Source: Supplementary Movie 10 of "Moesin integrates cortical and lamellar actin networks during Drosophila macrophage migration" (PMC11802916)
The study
The authors film macrophages (hemocytes) dispersing in living Drosophila embryos. These cells have a flat lamella and a rounder cell body. The study examines their actin networks and Moesin, a protein that links actin to the plasma membrane and is controlled by phosphorylation and by binding the lipid PIP2.

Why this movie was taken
To follow one Moesin variant together with actin in randomly migrating hemocytes. The cells carry a single copy of GFP-tagged MoesinTD, a phosphomimetic mutant thought to be constitutively active, in an otherwise wild-type background. Actin is labelled with srpHemo-Moe::3xmCherry. Left panel: MoesinTD, inverted grey (darker is more signal). Middle: actin, inverted grey. Right: merge, MoesinTD green, actin magenta, overlap whitish. Airyscan confocal imaging; embryos are stage 15 unless stated otherwise. The printed clock runs from 00:00 to 19:40, apparently min:s, over 119 frames (so about 10 s apart). Scale bar 10 µm.

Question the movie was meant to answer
Where in the hemocytes is MoesinTD found, and how, if at all, does its signal change or move over time compared with actin?

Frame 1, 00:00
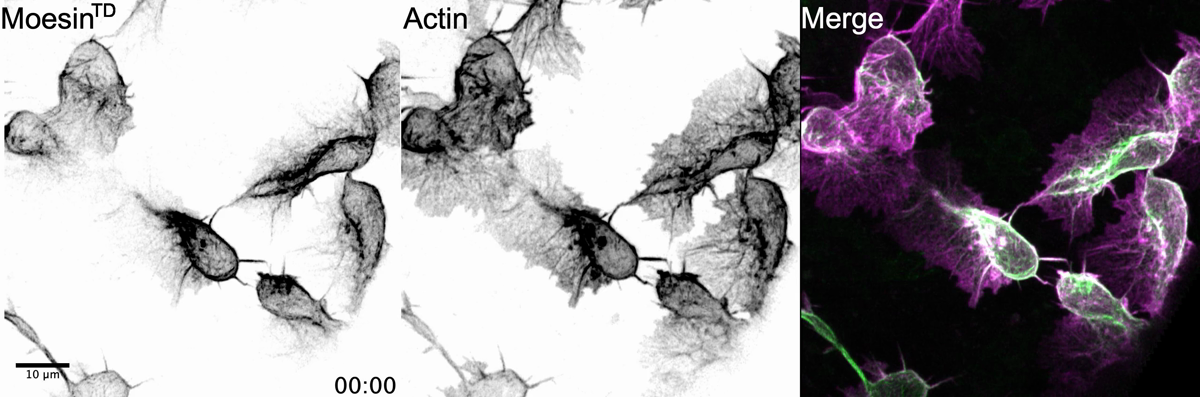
Hemocytes, the embryo's macrophages, disperse by spreading a thin lamella in which, in these cells, branched actin typically assembles at the front and flows back toward the rounder cell body. Moesin normally ties cortical actin to the plasma membrane once PIP2 binding and phosphorylation open it. MoesinTD mimics the phosphorylated state, so the movie asks whether a supposedly always-active linker still finds a restricted place, and whether it keeps that place as the actin remodels. Wild-type Moesin is also present, and the actin reporter is itself built from Moesin's actin-binding region, so it marks filaments without reporting linker activity.

At the start the cells are already polarised, and MoesinTD is strongly asymmetric. It lines the cell-body cortex, concentrates where body meets lamella, and fills the thin fibres trailing from the central cell's rear. Into the lamella it fades to faint streaks, while actin continues to a ragged outer edge, leaving the outer lamella dominated by actin in the merge. Actin binding alone therefore does not predict where MoesinTD sits. Membrane composition, such as PIP2, or rearward transport on flowing actin could each exclude it from the front; thicker cell bodies also brighten both signals, but cannot explain their differing ratio.

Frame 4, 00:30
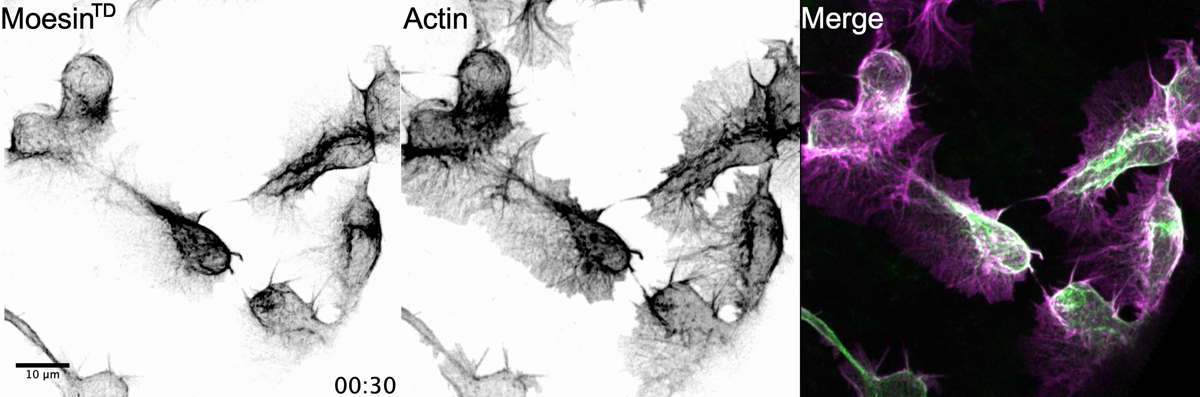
The hemocytes are remodelling within tens of seconds, and MoesinTD moves with the cell body and contractile-looking actin rather than filling the newly spread lamella. Much of the change falls between 00:20 and 00:30, where all cells shift about as much as they otherwise do in 20 s, so some time may be missing there and rates should not be read from it. The central cell extends its actin sheet further along the flank of its body, yet MoesinTD there stays a faint haze. One of its rear fibres, straight at first, bends and then shortens into a hook still rich in MoesinTD, probably because its far attachment released and tension was lost.

In the upper-left pair, the upper cell's body narrows and its ragged side lamella withdraws as actin and MoesinTD both darken at its base, which suggests local contraction gathering cortex, though thickening would add signal. Toward this pair, the central cell's MoesinTD draws out into a narrow streak along linear actin where the lamellae meet. Other work shows colliding hemocytes couple their actin networks (PMC4398973); that may be starting here, but contact alone cannot establish it. The front-to-body asymmetry therefore survives active remodelling.

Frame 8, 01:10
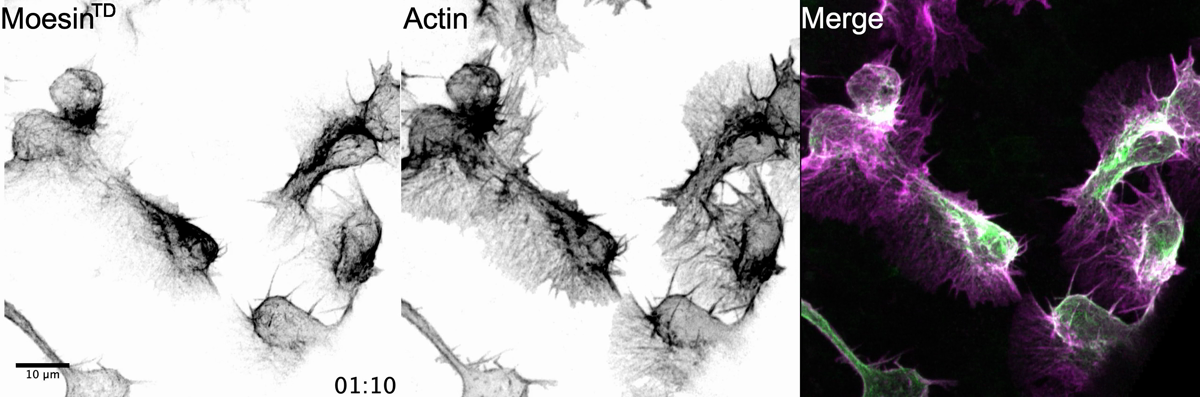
The hemocytes are retracting and re-spreading, and MoesinTD is redistributed with the contracting cell bodies. The central cell takes its hooked rear fibre back into the body, and the thread toward the cell below it disappears. MoesinTD stays dense at this compacting rear, where short new spikes appear. Its streak toward the upper-left pair shortens and fades although the actin sheets still meet, so overlap of lamellae is not enough to hold it there.

On the right, the upper cell draws back its pointed arm while its lamella meets its lower neighbour's. Straight actin bundles form across this zone, probably pulled taut as the gap opens, and they carry only faint MoesinTD. In that neighbour, MoesinTD shifts from a mid-body band to a dense patch at the lower body, where actin gathers too. Cortical contraction or flow could carry both, though local thickening may add signal. Even a phosphomimetic linker is thus relocated within a minute, yet stays sparse in spreading lamellae.

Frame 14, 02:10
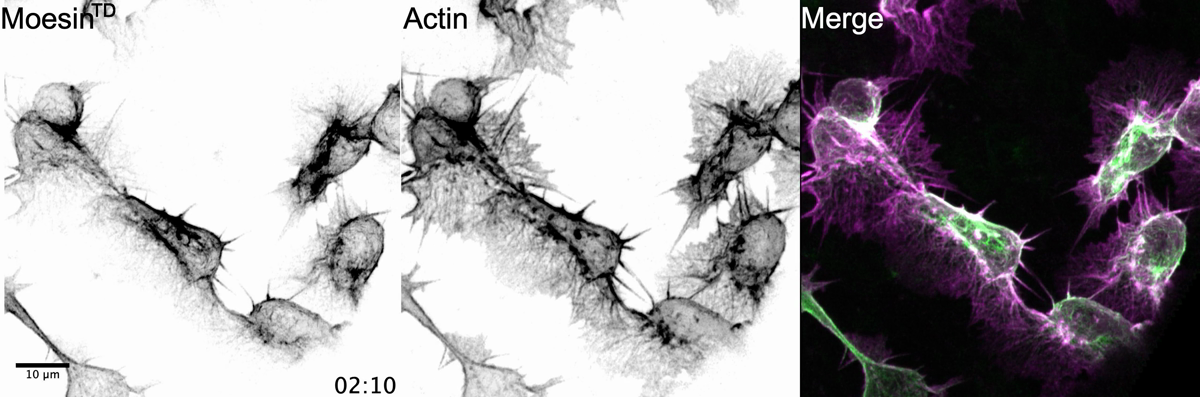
The right-hand hemocytes complete their separation, while the central cell becomes tethered at both ends. Straight actin bundles spanning the right pair thin and lose their bridges as the gap opens, leaving spikes on the lower cell, consistent with tension pulling the contact apart. The upper partner's body shortens but keeps dense MoesinTD. The lower cell's dense patch disperses over about half a minute, with actin loosening too, and a broad actin lamella spreads with little MoesinTD, so that accumulation was transient and probably followed local contraction.

The central cell re-forms a MoesinTD-rich strand along linear actin up to the upper-left pair, and its rear gains threads to the cell below carrying both markers. The strand returns once the actin between the cells has become linear, which fits pull across the contact better than overlap of the sheets. MoesinTD may favour stable, tensed or rearward cortex over freshly branched actin, though thicker bundles would also raise its signal.

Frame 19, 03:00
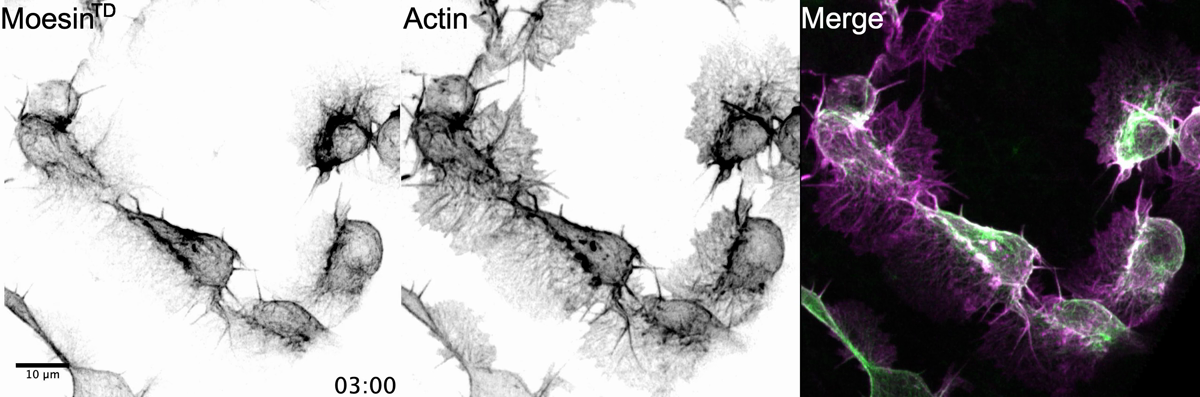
The right-hand hemocytes, now parted, re-polarise, and each rebuilds a MoesinTD-rich boundary between body and lamella. In the lower one, scattered actin clumps over the body align within about 40 s into a straight band at the base of its fanning lamella. MoesinTD concentrates in the same band and runs into the spike above it, yet remains weak in the fan. Its upper partner pulls in its remaining arm and rounds up, gathering MoesinTD into a dense arc beside the body while actin spreads well beyond it.

Rearward flow is under way in these lamellae. Actin in the central cell's lamella moves toward the body at about 4-5 µm/min, and the faint MoesinTD texture drifts inward with it, somewhat more slowly. Flow meeting contractile cortex could therefore feed such boundaries, although this does not show that it alone builds them.

The central cell's tethers prove short-lived: MoesinTD along the upper strand thins and breaks up while actin sheets still bridge the gap, and the thick rear bundle splays into spikes as finer threads let go. This fits MoesinTD marking tensed or bundled cortex, rather than contact itself, but tension is only inferred.

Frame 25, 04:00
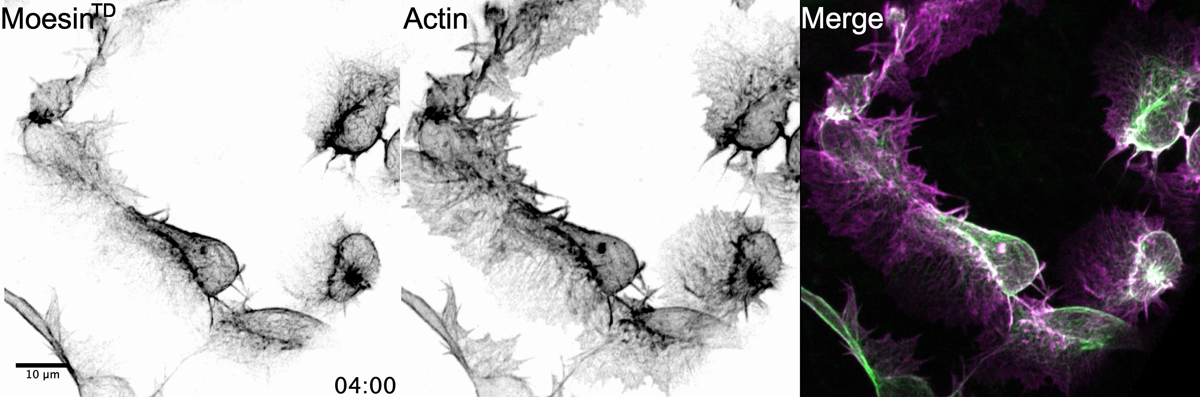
The hemocytes are redistributing their cortex, and MoesinTD both gathers and disperses within a minute. In the lower right-hand cell, the boundary band persists while the body shrinks and rounds; from about 03:40 a dense focus with radiating fibres appears inside the body outline, rich in both markers. Meanwhile its lamella fans out, rich in actin but poor in MoesinTD. This is probably a local contraction drawing cortex inward, although rounding adds thickness. Its upper partner does the opposite: its dense arc holds until about 03:40, then loosens into a fibrous mesh reaching into the inner lamella as the body enlarges. MoesinTD there outweighs actin, so it does not simply copy filament density.

The central body smooths into a teardrop outlined by MoesinTD as its lamella broadens. In the upper-left pair, the upper cell shrinks, keeping MoesinTD at its base and along a strand to the cell above, whereas the flattening lower cell fades to haze. Accumulation thus seems to track compacted cortex and to be reversible.

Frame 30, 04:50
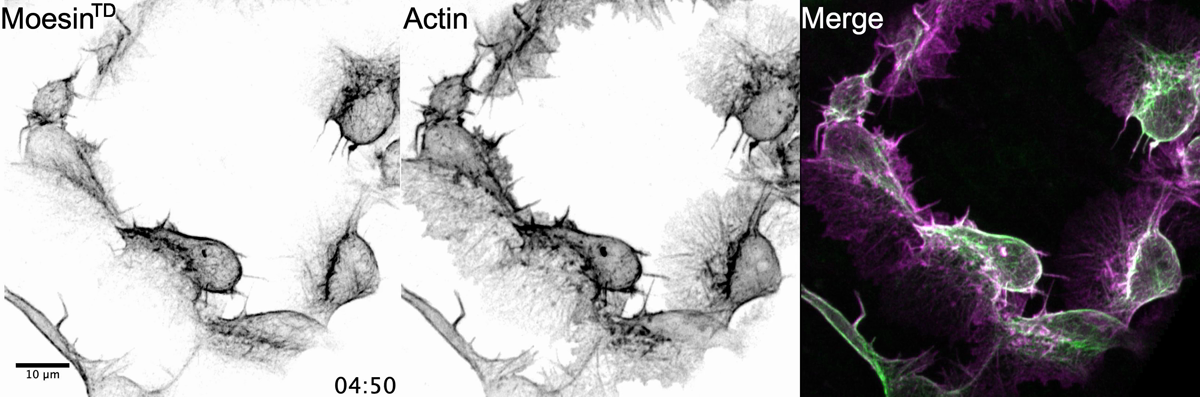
The hemocytes exchange transient contractile foci for elongated, apparently tensed cortex, and MoesinTD shifts with that change. In the lower right-hand cell, the radiating focus loosens over about 20-30 s in both markers, leaving a smoother, larger body, while the band at the lamella base persists. The focus was therefore short-lived, whereas the boundary is re-established or held. This cell's actin sheet then extends upward and meets, at about 04:20-04:30, the lamella of a third cell at the edge of the view, which lies between it and its former upper partner. Straight bundles form within 20 s and the body draws to a point beneath them, suggesting contact under pull. MoesinTD enters these bundles but stays denser in the band. Across the same cell's fan, actin and the sparse MoesinTD both flow back toward the body at about 3-5 µm/min.

In the upper-left pair, the dense patch between the cells weakens. The lower cell pulls in its spiky flank and tapers toward the central cell, its MoesinTD haze gathering into lengthwise fibres. The central cell's boundary instead loosens into patches as its body rounds, yet its broad lamella remains MoesinTD-poor. Tension or bundling could explain both gains, though narrowing also concentrates signal.

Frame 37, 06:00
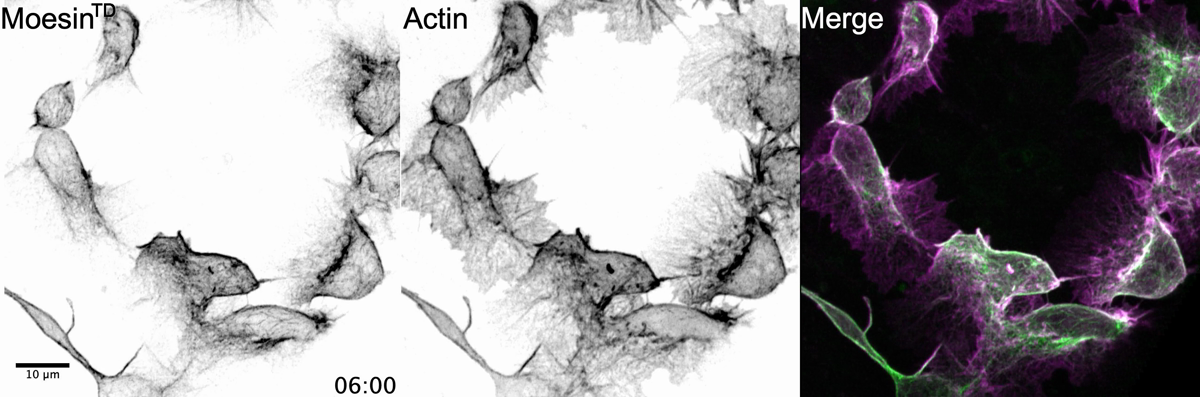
The hemocytes are retracting their trailing ends and starting new protrusions, and MoesinTD follows the retracting cortex. The cell below the central one withdraws its right-hand actin sheet into a spiky tip by about 05:40; MoesinTD condenses there and outlines the smoothing spindle body. Where this body meets its lamella, MoesinTD also gathers into dense fibres by 06:00, with much less matching actin. The upper right cell pulls in its rear spikes, keeping its MoesinTD mesh beside the lamella.

In the upper-left pair's lower cell, actin clumps along one flank by 05:10-05:20, then a lamella fans out there within about 40 s. MoesinTD joins the flank focus only briefly and barely enters the fan, while its lengthwise fibres fade as the body smooths, so those fibres were transient too.

The lower right-hand cell's band lengthens toward its pointed tip until about 05:40, then frays into the inner lamella, perhaps as the pull from the third cell eases. The central cell's body draws out toward the lower right-hand cell on a thin, actin-rich thread.

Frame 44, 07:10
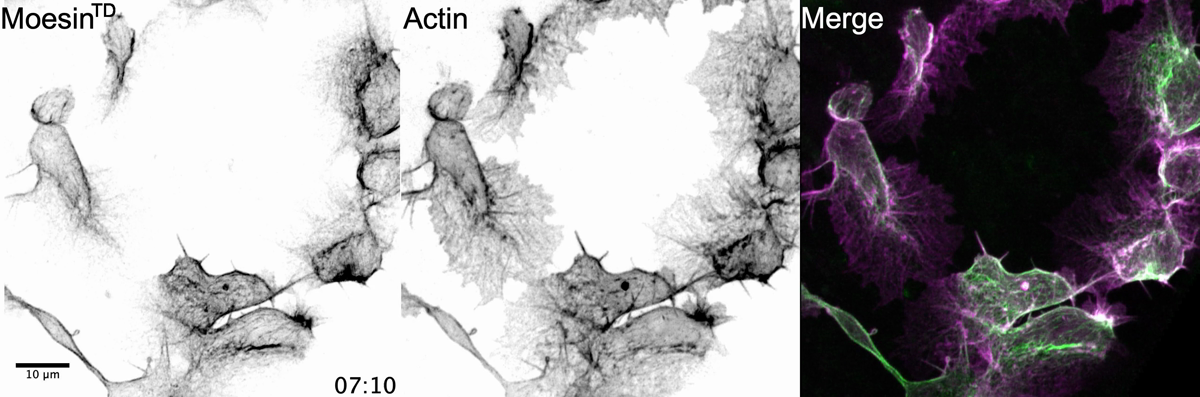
The hemocytes draw their cortex together again, and MoesinTD follows the compacting bodies and straight bundles rather than the growing fans. In the lower right-hand cell, the frayed band breaks into clumps by about 06:20. The body then loses its point and shrinks, sprouting short rear spikes, probably retraction fibres. By 07:10 both markers gather in an irregular patch between body and lamella. The central cell's thread becomes a straight bundle reaching this body by 06:40 and persists, carrying some MoesinTD; tension is plausible but not measured.

In the cell below, the MoesinTD fibres where body meets lamella are strongest at about 06:10-06:30, then straighten and lengthen into a parallel set by 07:10. MoesinTD outweighs actin there, so bundling or extra thickness alone cannot explain its enrichment. The upper right cell's mesh also condenses, into a partial arc.

The upper-left pair's lower cell spreads a broad, rounded actin fan that pulls clear of the central cell. From about 06:30 its actin streams back toward the body at about 5 µm/min, and the faint MoesinTD streaks within it move inward at a similar pace. MoesinTD stays dense only on the body, flank and rear fibres.

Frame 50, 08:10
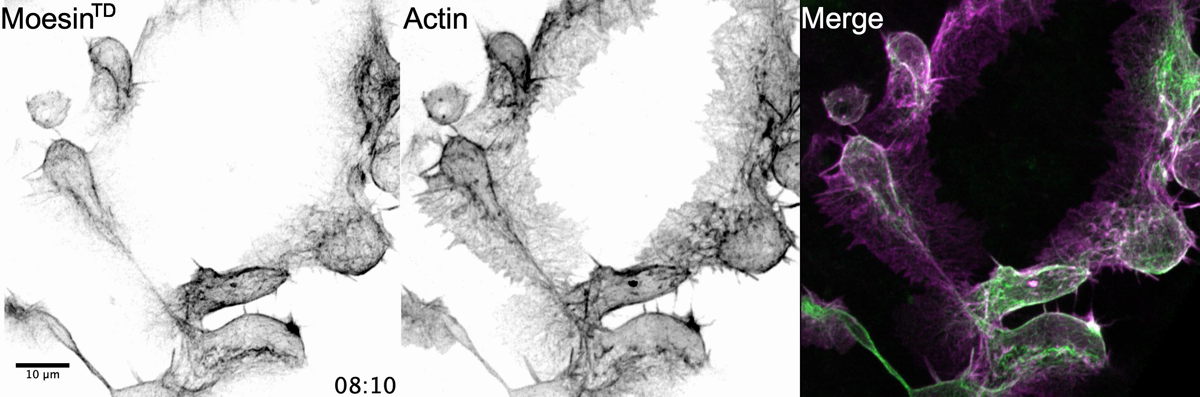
The hemocytes release some contractile links and form another, and MoesinTD changes with them. The bundle joining the central and lower right-hand cells kinks from 07:30 and dissolves into mesh by 08:10, suggesting lost tension. Meanwhile the right-hand cell's irregular patch resolves into a cortical rim, then loosens into clumps in the inner lamella as the body rounds. MoesinTD there becomes a patchy mesh, while the outer actin sheet stays MoesinTD-poor.

In the upper-left pair, the lower cell's fan reaches the central cell's end around 07:40-07:50. By 08:10 a straight actin strand runs from its body through the lamella to the junction of the central cell's end with the pole of the cell below, and MoesinTD extends along it as a narrow streak. Colliding hemocytes are known to build such a linking actin fibre after their lamellae meet (PMC4398973), and MoesinTD evidently can cross a lamella on linear actin. The pair's small rounded upper cell separates, leaving a brief thread.

The central body narrows, opening a gap to the cell below, where the MoesinTD-rich parallel fibres bend into an arc and break into patches. Such enrichment is thus reversible, although changing thickness also contributes.

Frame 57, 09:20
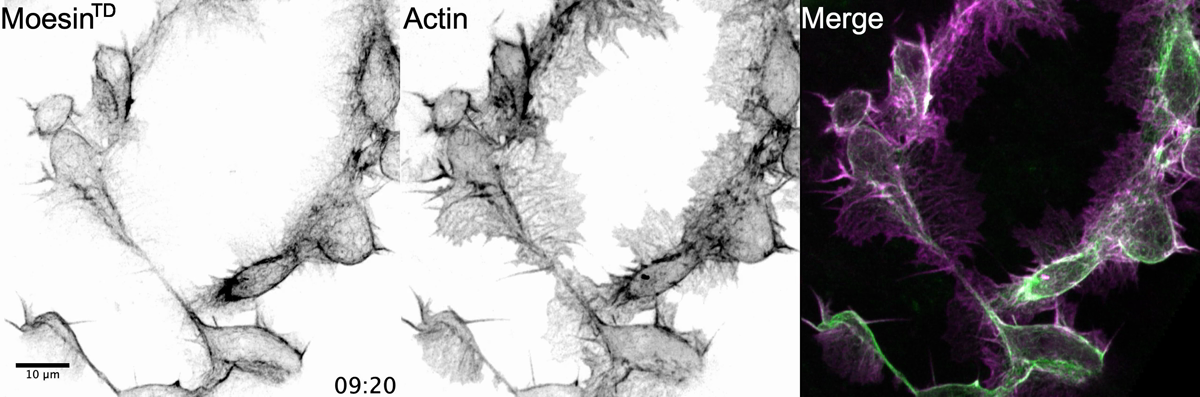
The hemocytes are pulling back from a contact, and MoesinTD concentrates at the retracting pole of the central cell. By 08:30 this cell's end mesh gathers into a focus of both markers on its upper edge, strongest in actin at about 08:40. From 08:50 the actin focus spreads out, while MoesinTD stays as a dense, widening patch to 09:20 and exceeds actin in the merge. The linker thus joins the condensing actin and then outlasts it, which thickness alone cannot explain. Beside it, gaps flanked by straight spikes open in the upper-left cell's lamella, while the surviving fan becomes ribbed with actin bundles. Hemocyte collisions elsewhere show similar lamellar retraction under tension (PMC4398973).

The long strand crossing that lamella survives with its thin MoesinTD streak. As the central body withdraws from the junction, the strand remains anchored on the pole of the cell below.

The cell below loses the dense focus at its far tip, and a small actin sheet emerges there with little MoesinTD. A new fan beside the central cell is equally MoesinTD-poor, so protrusion and enrichment remain separate.

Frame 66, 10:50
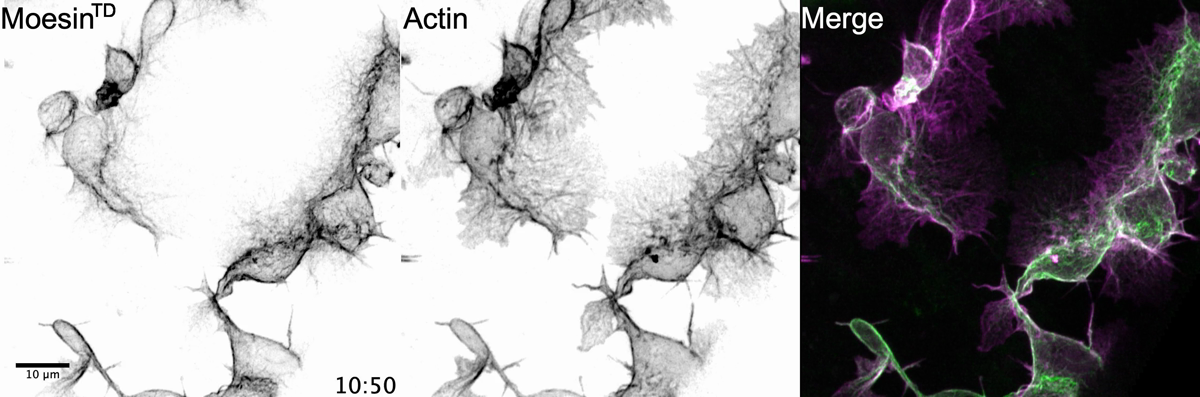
The hemocytes break a long mechanical link and rebuild their polarity, and MoesinTD follows the cortex that is left. The strand from the upper-left pair's lower cell to the cell below parts at about 10:20. Its stump then shortens and bends, as expected if it had been under tension, but keeps its MoesinTD streak while the actin lamella re-spreads around it. In the cell above the pair, a focus at the base from about 09:50 compacts into a dense knot of both markers as the body shrinks; its MoesinTD-dense area grows about fourfold, to some 16 µm², by 10:50, probably through strong local contraction. The pair's own small upper cell stays round and weakly labelled.

The lower right-hand cell forms another radiating focus at 09:30-09:40. By 10:40 actin there has largely smoothed out, yet a MoesinTD patch remains on the body, so the linker can outlast the actin accumulation. A MoesinTD-poor lamella meanwhile emerges from its opposite side. The central cell's polar patch loosens into fibres, then tapers into a neck tethered to the cell below. MoesinTD in the upper right cell condenses into a cable at the lamella base.

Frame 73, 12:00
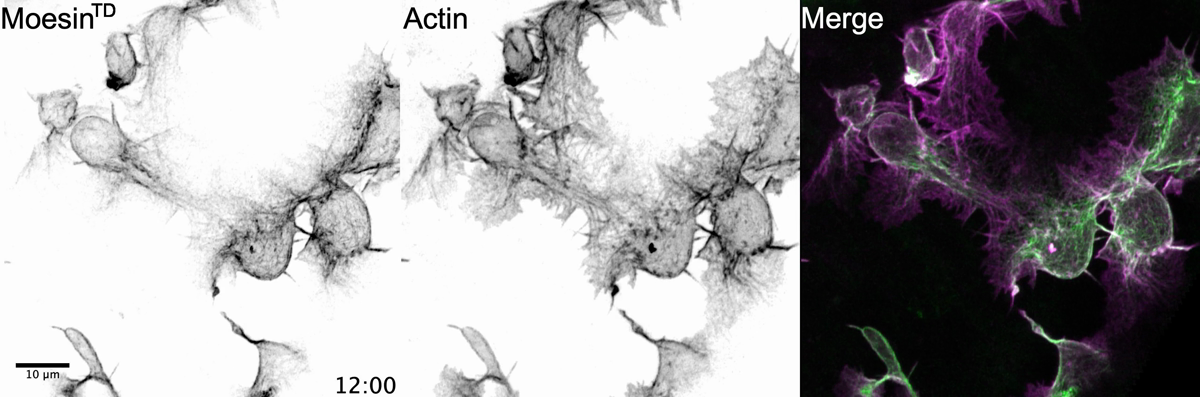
The hemocytes exchange one mechanical link for another, and MoesinTD spreads into the new linear array while leaving the broken one. The lower cell of the upper-left pair re-extends its lamella into the central cell's by about 11:10-11:20. Within 20 s its actin, including the old stump, splays into near-parallel fibres running toward the contact. MoesinTD follows as fainter strands rather than a single streak, and the surrounding sheet stays poor in it. This resembles actin coupling in colliding hemocytes (PMC4398973), though tension is inferred.

The central cell's neck thins and snaps from the cell below between 11:50 and 12:00, leaving knobbed stumps. Its dense MoesinTD lining had already loosened as the body rounded, and becomes a mesh over it. A gap opens between this body and the lower right-hand one by 11:30-11:40, crossed by short bridges rich in both markers, while the latter's MoesinTD patch evens out toward a cortical rim.

In the cell above the pair, the knot shrinks to a small polar cap as the body lengthens: its MoesinTD-dense area halves to about 7 µm², though the cap itself stays dense. Even this strong accumulation is being dispersed.

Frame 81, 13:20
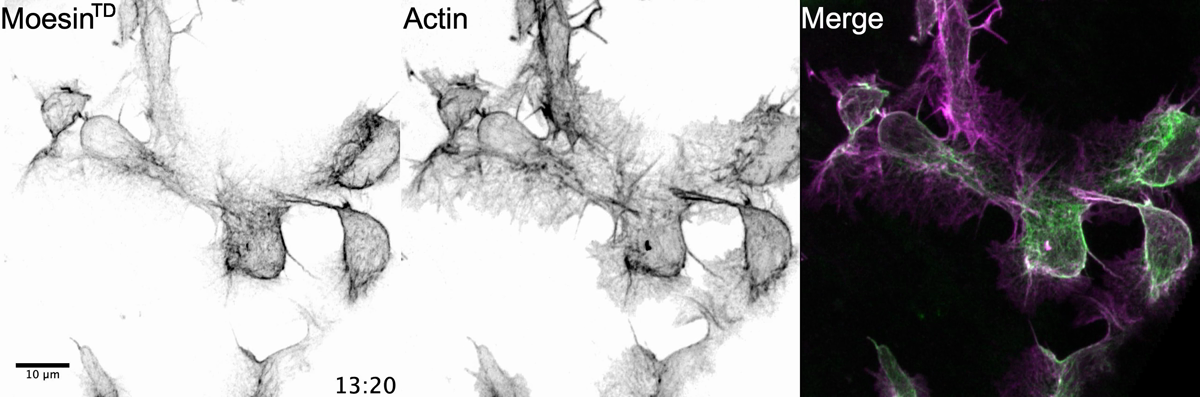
The lower right-hand hemocyte pulls out of a shared contact, and its lamella collapses into a straight linear link. Its actin fan narrows from 12:30 as the short bridges to the central cell let go. By 13:10 it has become a dense pair of bundles drawing the body to a point, probably under tension. MoesinTD enters these bundles, but actin predominates there. As this cell parts from the upper right cell after 12:50, the latter's long-lived MoesinTD cable buckles into loops and clumps, suggesting lost tension.

The central cell absorbs its stump within about 30 s and spreads a MoesinTD-poor lamella there. Its MoesinTD remains a mesh over the body, then also thickens along the lower rim by 13:20.

Above the upper-left pair, a different cell enters as its broad actin sheet gathers into an elongated column. Its MoesinTD looks weak, but both markers rise by about a third and their ratio hardly changes. That ratio is low throughout, about 0.25-0.3 against 0.5 or more on neighbouring bodies, so this cell probably carries less MoesinTD, and its paleness does not show that compaction fails to recruit the linker.

